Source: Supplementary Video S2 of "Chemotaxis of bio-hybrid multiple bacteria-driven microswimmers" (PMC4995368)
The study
The authors attach several flagellated Serratia marcescens bacteria at random to 3.1 µm polystyrene beads and test how these microswimmers move in a gradient of L-serine, a known attractant for free-swimming bacteria.

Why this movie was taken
The caption gives only the video number; from the frames it is most likely the swarm recording in the L-serine gradient, but a no-gradient control was also filmed in the study. The beads are fluorescent, shown in greyscale; bright dots are individual microswimmers. Attached bacteria are not separately marked. Some beads may carry no bacteria. Single panel: the flow-free middle channel (500 µm wide, 200 µm high) of a three-channel agarose device, seen with a 10x objective. In the gradient experiments the gradient runs along the image's vertical axis (0.1 mM/mm); which side is higher is not labelled. Recorded at 5 frames per second; the label says 6x speed. In the study, recordings lasted about 10 min, starting about 2 min after flow began; the span of this file is not stated. No clock or scale bar.

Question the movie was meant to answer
How are the microswimmers distributed across the channel, and does this change over time?

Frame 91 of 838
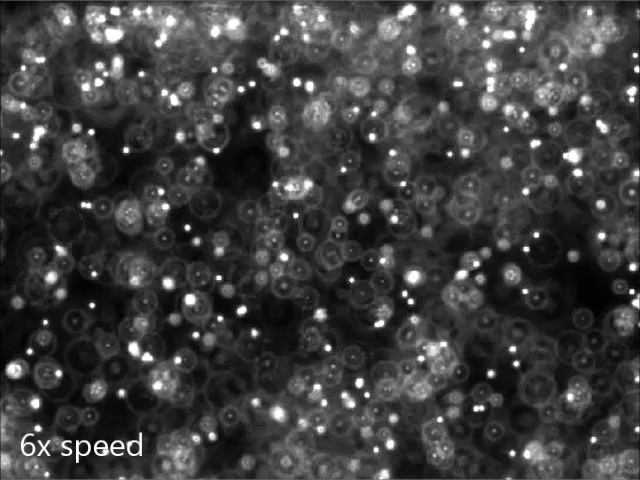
Each microswimmer is a 3.1 µm bead carried by several Serratia marcescens cells stuck on at random angles, so their flagellar thrusts partly cancel and the remainder pushes and spins the bead. In free-swimming enteric bacteria such as E. coli, serine binding to Tsr receptors inhibits the kinase CheA, so less phosphorylated CheY reaches the motors, cells tumble less, and runs up the gradient lengthen; methylation resets the receptors, letting the cell compare present with past. Serratia probably works similarly. The experiment asks whether attached cells, which sense concentration changes only as the whole bead moves, can still bias its path enough to shift the population.

This is the first recorded frame, after a title card reading "Chemotactic Drift of Bacteria-propelled Microrobots", so this is very probably the gradient recording and not the control. The swimmers already occupy the whole channel width and much of its depth: sharp dots are beads near focus, while discs and rings are beads above or below it, so brightness is not a count. Several beads sit in tight clumps, perhaps joined by shared bacteria or simple adhesion. Beads look somewhat more crowded beside the upper side wall, with a lesser concentration near the lower one and darker gaps between. That could be drift that began before recording, trapping at walls, or uneven loading. One frame cannot separate these, nor tell propelled beads from bare ones that only diffuse.

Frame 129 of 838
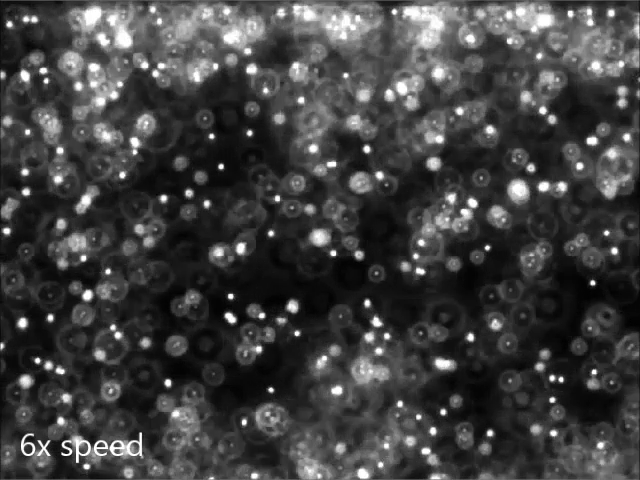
The swimmer population is becoming more lopsided. Beads beside the upper side wall go from scattered clusters to a somewhat denser, more continuous band, while the zone just below mid-channel thins and the dark gaps there widen. The shift is modest, but it builds through the interval rather than flickering, so the early crowding now looks less like uneven loading alone.

If the upper side is serine-rich, which is not labelled, a likely cause is that attached cells tumble less while their bead climbs the gradient, so its thrust and heading persist slightly longer that way. Beads of this kind in pH gradients reversed heading less often and swam slightly faster toward the favoured side (PMC4466791). Each bead would still wander, with only a small average drift.

A cluster-rich zone also remains near the lower wall, which suggests that wall trapping contributes: swimmers that reach a surface tend to linger there. Trapping alone should load both walls similarly, so the asymmetry favours a directional bias, though flow across the channel or beads changing depth could mimic it.

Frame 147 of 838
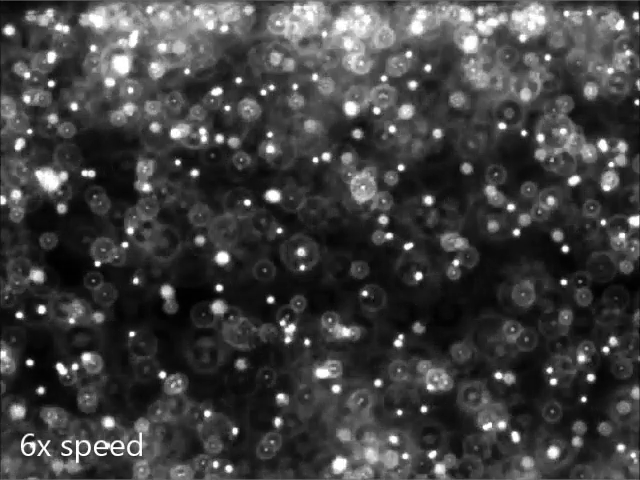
The swimmers keep shifting slowly toward the upper side wall while individuals move freely within the crowd, so the bias is a property of the population and not of fixed beads. The band beside that wall brightens slightly further, and the lower-middle stays sparse with a smaller cluster-rich zone below it. Just beneath the band, hazy clusters disperse and gaps fill, so local regrouping is superimposed on the slow trend.

In the left half, one bright clump moves along the channel as a unit while a defocused ring-shaped bead just below it moves the opposite way. Flow that differs with depth is the likeliest cause: beads in focus creep along, while blurred ones, lying above or below, travel several times faster, in directions that depend largely on the side of focus. Thrust from attached bacteria should push beads equally in all directions, yet motion along the channel far exceeds motion across it. The conspicuous travel is therefore mostly carriage by fluid. Any chemotactic bias would be a small average drift across the channel, hidden beneath it.

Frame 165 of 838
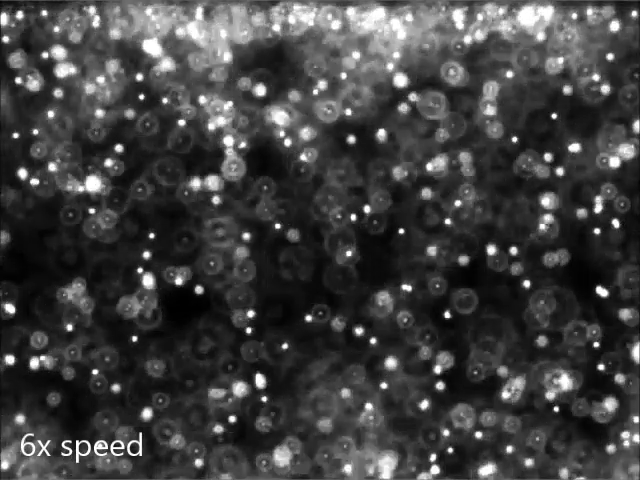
The swimmers hold the same uneven distribution, with a dense band beside the upper side wall that gains only slightly and fewer beads in the mid-channel. Below the band, one dark gap opens while beads crowd nearby, which is reshuffling and not clear drift up or down the expected gradient.

The bright clump in the left half moves on along the channel, then nearly stalls as it breaks into a smaller bright core with separate beads beside it. It may be loosely joined swimmers coming apart, or beads at different depths that only overlapped.

Just below it, a defocused bead and a brighter bead both travel the opposite way over similar distances. Such shared motion fits carriage by fluid at a particular depth better than randomly attached bacteria. The clump's stall would fit as well, if it drifted toward the depth where the opposed streams cancel. Being mostly along the channel, this flow need not create the wall-to-wall asymmetry, so a weak chemotactic bias remains possible.

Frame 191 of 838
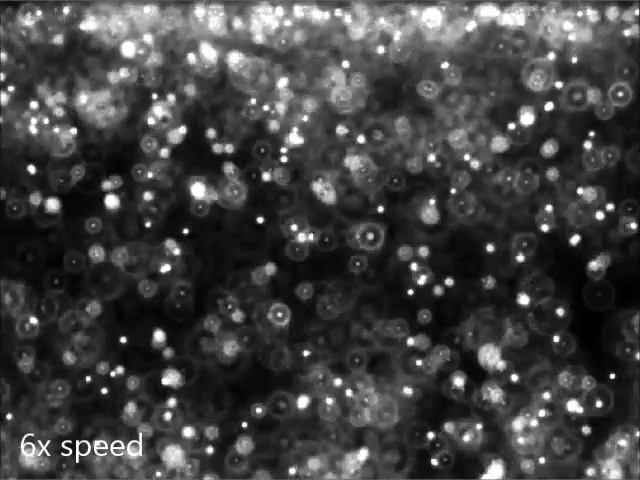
The uneven distribution persists, with the band beside the upper side wall perhaps packed more tightly against it, while individual swimmers keep travelling through the mid-channel.

In the left half, the bright clump that had stalled moves along the channel again, slowly at first and then faster. A second clump approaches it from the opposite side; the two merge briefly in the image, then separate and continue in their original directions. Passing without sticking or rebounding suggests they lie at different depths, so some apparent clumps are probably overlaps rather than joined swimmers. Opposed flow at different depths probably drives both.

Below them, one bright bead climbs steadily and obliquely from the lower-middle toward the upper wall, gaining about 80 µm at roughly 15 µm/s, if each frame is 0.2 s, while also moving leftward. Most beads cross the channel at only 1–2 µm/s, so a general cross-flow is an unlikely cause. Persistent bacterial thrust, possibly prolonged by suppressed tumbling, is the better explanation, and a bead with few or well-aligned cells could be this fast. One climber does not establish chemotaxis.

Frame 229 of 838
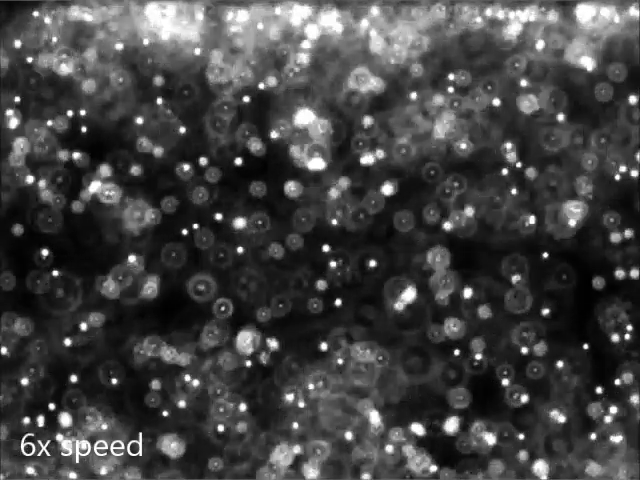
The swimmers increasingly favour the upper side wall, but the crowd is constantly exchanging members. A dense cluster stays against that wall in the left half, while the clumps just beneath it disperse into separate beads. Wall retention may help hold the band, whose overall gain is slow.

Transport along the channel is organised. In the lower half, one bright, defocused clump travels a long way leftward with little climb, slowing midway and then speeding up, at roughly 30 µm/s on average if each frame is 0.2 s. In the upper half, two neighbouring clumps enter from the left edge and move together the opposite way. Randomly attached bacteria should not give neighbours matched headings or such speeds, so fluid probably carries most of this motion. Its direction appears to be set mainly by depth, because beads blurred in opposite senses run opposite ways at the same distance from the wall. Recirculation in the sealed channel is one possible cause, but it is not visible.

One bright clump appears to climb obliquely toward the upper wall, though its identity is uncertain in the crowd. Any serine-dependent bias in bacterial thrust would have to be measured as average cross-channel drift over this background.

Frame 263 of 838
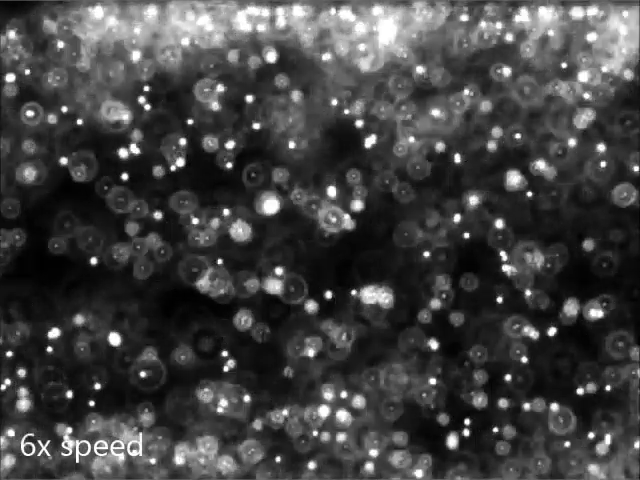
The swimmers remain concentrated beside the upper side wall, in a band that has become more continuous and now includes the far-right corner, while a gap opens beneath its left-centre part. This could be cross-channel drift, but the zone below the band fills and thins repeatedly, so one gap is weak evidence. A dense cluster in the band creeps rightward while staying at the wall, so the wall probably retains swimmers without immobilising them; flow is also slowest there.

In mid-channel, one bright clump keeps heading leftward at constant distance from the walls while another passes it the opposite way. Just above, two defocused swimmers go rightward while a third moves left between them and the leftward clump. Opposed headings at one distance from the wall fit flow that varies with depth, with bacterial thrust a smaller addition. The leftward clump in the lower half also continues and sharpens as it slows, as expected if it sinks or rises toward the focal plane, where sharp beads barely advance. None of these followed swimmers climbs far toward the upper wall, so any serine bias remains a small average.

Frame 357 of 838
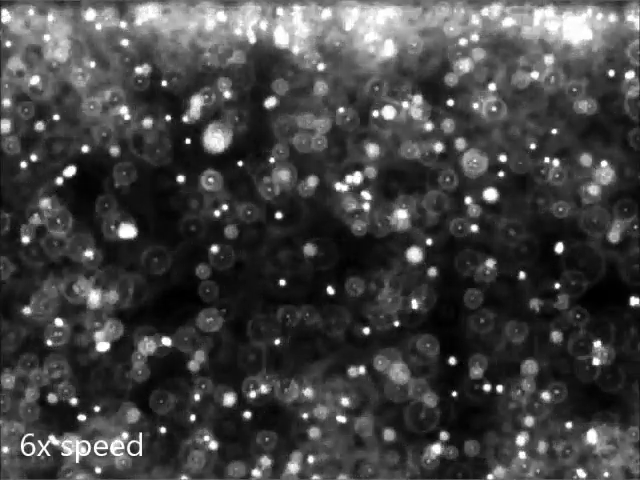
The microswimmer population is holding, and probably consolidating, its bias toward the upper side wall. The band there becomes more even along its length and keeps a fairly sharp inner edge over most of the interval, with darker fluid beneath its left-centre part. If that side is serine-rich, climbing beads whose cells tumble less could keep arriving while wall contact slows their return. The zone near the lower wall fills and thins without a lasting trend, so swimmers have not simply moved from one wall to the other.

In the upper mid-channel, one bright clump seems to travel leftward, slowly then faster, and ends broader and blurred, probably having changed depth. If every recorded frame is kept, its later pace is roughly 15 µm/s, fast for randomly attached cells whose thrusts partly cancel, so flow probably helps. It gains little net distance toward either wall. Chemotaxis, if present, is thus better read from the band than from conspicuous travellers.

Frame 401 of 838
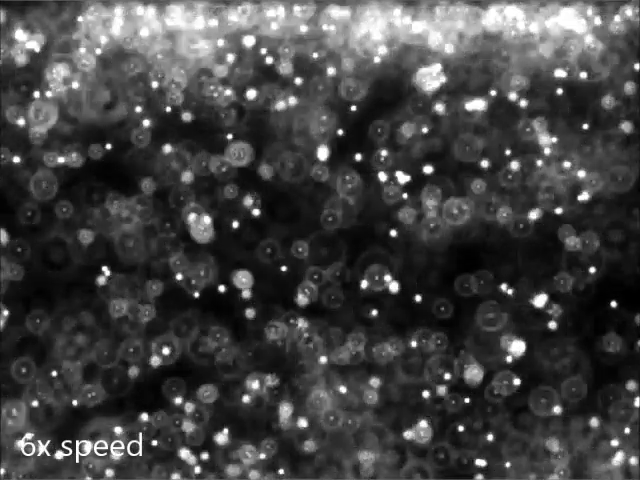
The population keeps its bias toward the upper side wall, but beads near that wall can still leave. A large bright cluster in the inner part of the band's right half probably peels away, moving leftward and obliquely into the channel, slowly at first and fastest at the end, ending roughly 80 µm from the wall. It starts some 45 µm out, so it shows loss from the band's inner edge and not release of beads pressed against the wall. The far-left corner of the band also thins, while the rest stays dense.

The traveller followed earlier in the upper mid-channel continues leftward and blurs into a ring, changing depth. A second defocused clump, in mid-channel, goes the same way; the two move at roughly 16 and 20 µm/s if each frame is 0.2 s. Such similar speeds point to fluid carrying both, and the peeling cluster's slow start would fit drag near the wall, where beads generally move much more slowly along the channel. The two drift slightly toward opposite walls, so neither reveals a serine response; any bias remains a population average.

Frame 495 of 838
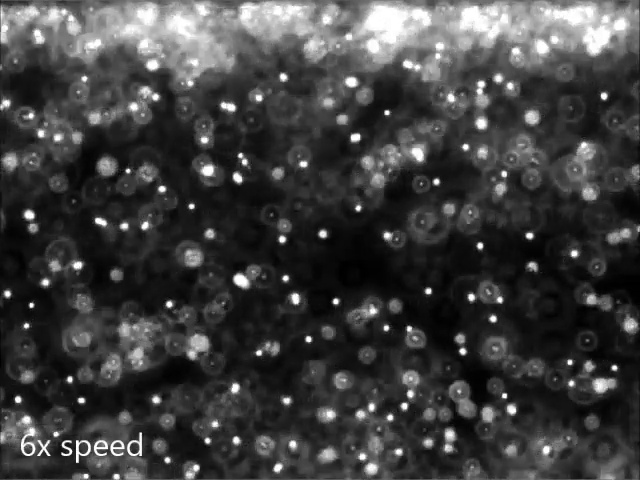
The microswimmers are consolidating beside the upper side wall. By mid-interval the far-left corner, thin before, refills, so that earlier loss was temporary. The band then stays continuous and bright, and its separate dots merge into haze, as expected if beads pile up through the depth, although defocus makes brightness a poor count. The fluid below thins, most clearly in mid-channel toward the right, while the lower-wall zone shows no matching build-up. Arrivals at the upper wall therefore probably exceed departures, fitting a serine bias plus wall retention if that side is serine-rich. Hazy clusters hanging beneath the left part of the band form and disperse, so its edge keeps exchanging beads.

One bright mid-channel clump travels about half the field leftward, pausing midway, at roughly 15–17 µm/s if every frame is kept. It rises slightly toward the upper wall, then slips back. Flow probably carries much of this motion, so the clump itself shows no clear climb; the growing band remains the better evidence for bias.

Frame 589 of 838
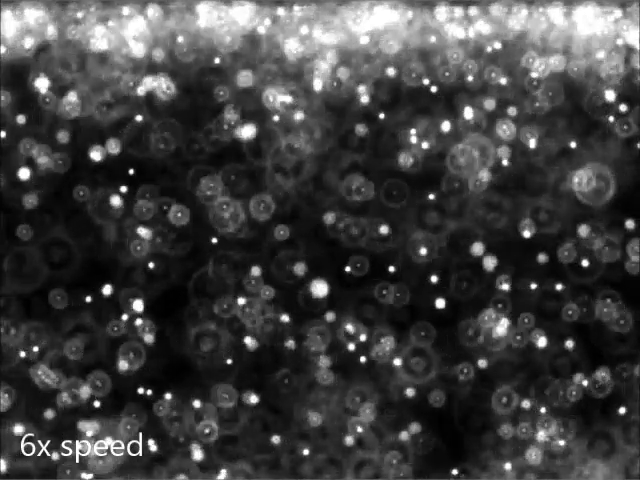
The microswimmers' band beside the upper side wall is becoming slightly denser, and it is now nearly unbroken along the wall as its left end fills in. The hazy clusters hanging beneath its left part thin out early, but patches return later, and the shoulder beneath the band is no emptier at the end. Whether those beads joined the band or dispersed cannot be told. Lower-wall clusters form and break up without lasting gain, and that zone thins slightly.

This fits continued arrivals with slow escape. The band stays narrow, with half its excess brightness within about 55–60 µm of the wall and no further sharpening. Chemotactic drift balanced by random wandering should eventually give a gradual decline across the channel, so retention or crowding at the wall probably steepens the profile, with defocused glow thickening it. Slow seepage through the porous agarose could also press beads against one wall, imitating chemotaxis; the no-gradient control would test that.

One bright mid-channel clump travels steadily leftward, roughly 7 µm/s if each frame is 0.2 s, staying nearly level between the walls. It shows transport, not a serine response.

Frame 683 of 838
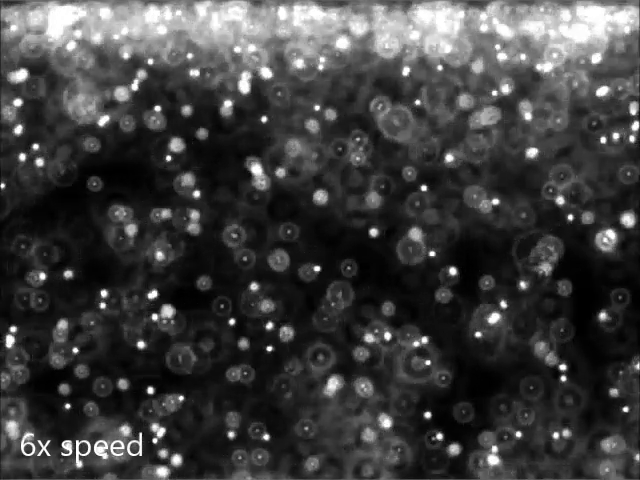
The microswimmers keep their strong accumulation at the upper side wall, and the band stays continuous along it. It gains a little more until about the middle of the interval and then levels off. Beneath the right half of the band, a looser zone of beads and haze fills in and thins by turns, and it is extensive by the end, while darker fluid persists through much of mid-channel. The population therefore has a dense wall layer with a patchy shoulder. A shoulder could hold swimmers arriving on serine-biased paths or ones leaving the wall. The lower-wall zone shows no lasting gain.

One strongly defocused bead or small group, starting at far right, travels leftward throughout. It stays nearly level at first, then climbs toward the upper wall, gaining about 60 µm, or roughly 3–4 µm/s on average if each frame is 0.2 s. Its faster along-channel motion is probably mostly flow; the climb could be bacterial thrust, but fluid moving across the channel would look the same.

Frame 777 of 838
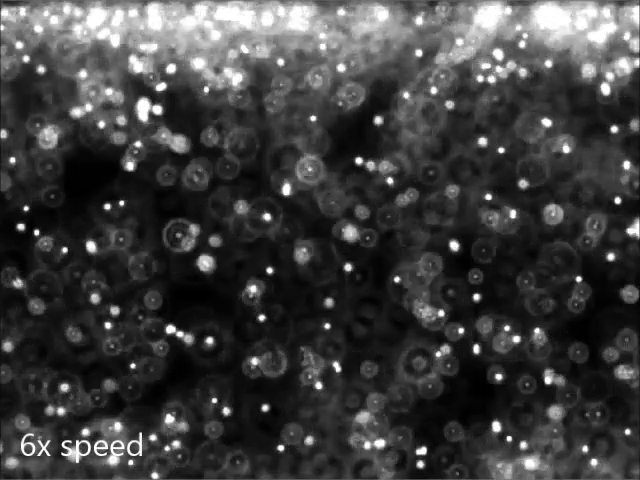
The microswimmers still gather at the upper side wall, but the dense layer has become uneven. Hazy beads extend the shoulder deeper beneath its left and central parts, while the right-centre stretch thins from mid-interval and is partly broken by the end, with an oblique tongue of beads reaching into the channel beside a dark gap. Whether that tongue is arriving or leaving is unclear. Many beads arranged together probably reflect local fluid motion reshaping the crowd more than coordinated chemotaxis. The earlier picture of steady consolidation therefore does not hold here: the bias persists without obvious net gain, perhaps nearing balance between arrivals and escape.

One large defocused ring in the lower half stays fixed, probably a bead stuck to the floor or ceiling, so stage drift does not explain the motion around it. A bright defocused swimmer or group, by contrast, travels steadily leftward in the upper mid-channel, roughly 19 µm/s if every frame is kept. It stays nearly level, again suggesting flow-assisted transport without a serine-directed climb.

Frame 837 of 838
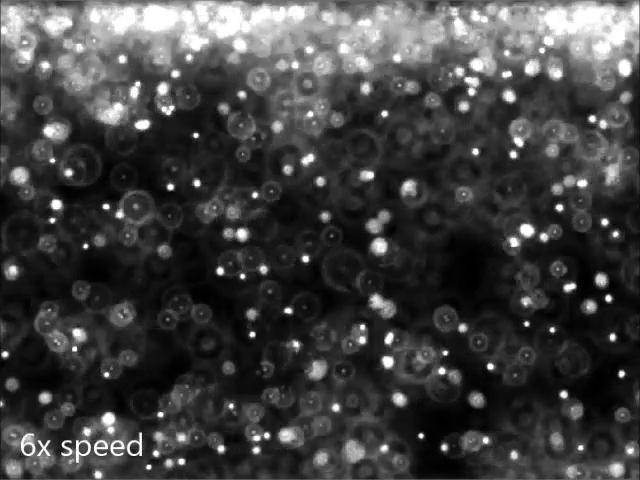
The microswimmers partly restore their layer at the upper side wall as the movie ends. The broken right-centre stretch stays dim past the middle of the interval and refills only toward the end, remaining the weakest part of the band; the oblique tongue loses its outline early, and the dark gap beside it largely fills. The unevenness therefore looks like a local rearrangement, not the start of a general decline; whether the tongue's beads joined the band is unclear. A patchy shoulder remains beneath the left and centre, and the lower-wall zone gains nothing lasting.

In the right half, one bright clump travels leftward at nearly constant distance from the walls, roughly 10 µm/s if each frame is 0.2 s. A faster one ahead of it slips slightly away from the upper wall. Transport thus continues beneath a persistent band, without either traveller showing a climb.

Overall, the population becomes strongly asymmetric and then stays so. If the upper side is serine-rich, weak chemotactic drift plus wall retention probably explains it, but slow cross-channel flow remains possible without the control.

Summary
Each microswimmer is a bead pushed by randomly attached Serratia whose thrusts partly cancel. In related enteric bacteria, rising serine suppresses tumbling, which could make a bead's path persist longer up the gradient. The recording starts at frame 91, after a title card reading "Chemotactic Drift of Bacteria-propelled Microrobots"; at 0.2 s per frame (6x label, assuming 30 frames per second playback) it spans about 2.5 min. At first swimmers filled the channel and were only slightly crowded beside the upper wall. The band there then grew gradually: about a third of its eventual brightness gain had come by frame 165 (15 s into the recording), about 60% by frame 357 (53 s) and over 90% by frame 589 (100 s). It levelled off near frame 640 (110 s). Its right-centre stretch broke open from about frame 720 and had only partly refilled by frame 837 (149 s). The mid-channel thinned but kept moving swimmers, and the lower-wall zone gained nothing lasting. The likely explanation is weak cross-channel drift plus wall retention. Most of the conspicuous travel ran along the channel, and fluid moving oppositely at different depths probably carried it.

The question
Yes, the distribution changes. Swimmers spread across the channel with a mild upper bias become strongly concentrated beside the upper wall over roughly the first 110 s, and the bias then holds with local rearrangements but no further gain. Swimmers remain throughout the rest of the channel, so the bias is incomplete. Defocus, saturation and overlap prevent counting, so the time course comes from brightness. The title card makes the gradient experiment far likelier than the control. The serine-rich side is still unlabelled; in the companion movie of free-swimming bacteria, titled as chemotaxis, the cells also crowd the upper edge, which would fit if the orientation is the same. Bare beads cannot be recognised, and slow cross-channel flow could produce the same asymmetry.

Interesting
First, the slow drift and the band agree in size. Tracked swimmers between about 110 and 360 µm from the upper wall moved toward it at only about 0.3–0.4 µm/s on average, while the brightness-weighted centre of the population moved by about 50 µm in 150 s, a similar rate. Similar Serratia-driven beads drifted at about 0.5 µm/s in pH gradients, with heading bias supplying most of it and speed bias the rest (PMC4466791). That study also reported ambient flow near 0.4 µm/s, so I am moderately confident of the drift but not of its cause. Bacteria-free tracer beads and a reversed gradient would separate flow from chemotaxis.

Second, along-channel motion sorts by depth. Sharp beads creep at a few µm/s, while blurred ones reach 10–20 µm/s; disc-like images mostly run leftward and ring-like ones mostly rightward. Motion along the channel is five to six times more variable than motion across it and dies away near the upper side wall, and lateral neighbours do not share a velocity. This points to opposed streams above and below focus in a supposedly flow-free channel, perhaps recirculation. I am fairly confident of the pattern and unsure what drives it. Three-dimensional tracking of passive beads would show the flow profile.

Third, against this background a bright bead climbed about 80 µm toward the upper wall at roughly 15 µm/s (frames 165–191), far faster than typical cross-channel motion. Strong bacterial thrust is the best explanation, but one case says nothing about serine. Labelling the attached cells would show whether fast climbers carry fewer or better-aligned bacteria, and whether such beads supply the band.

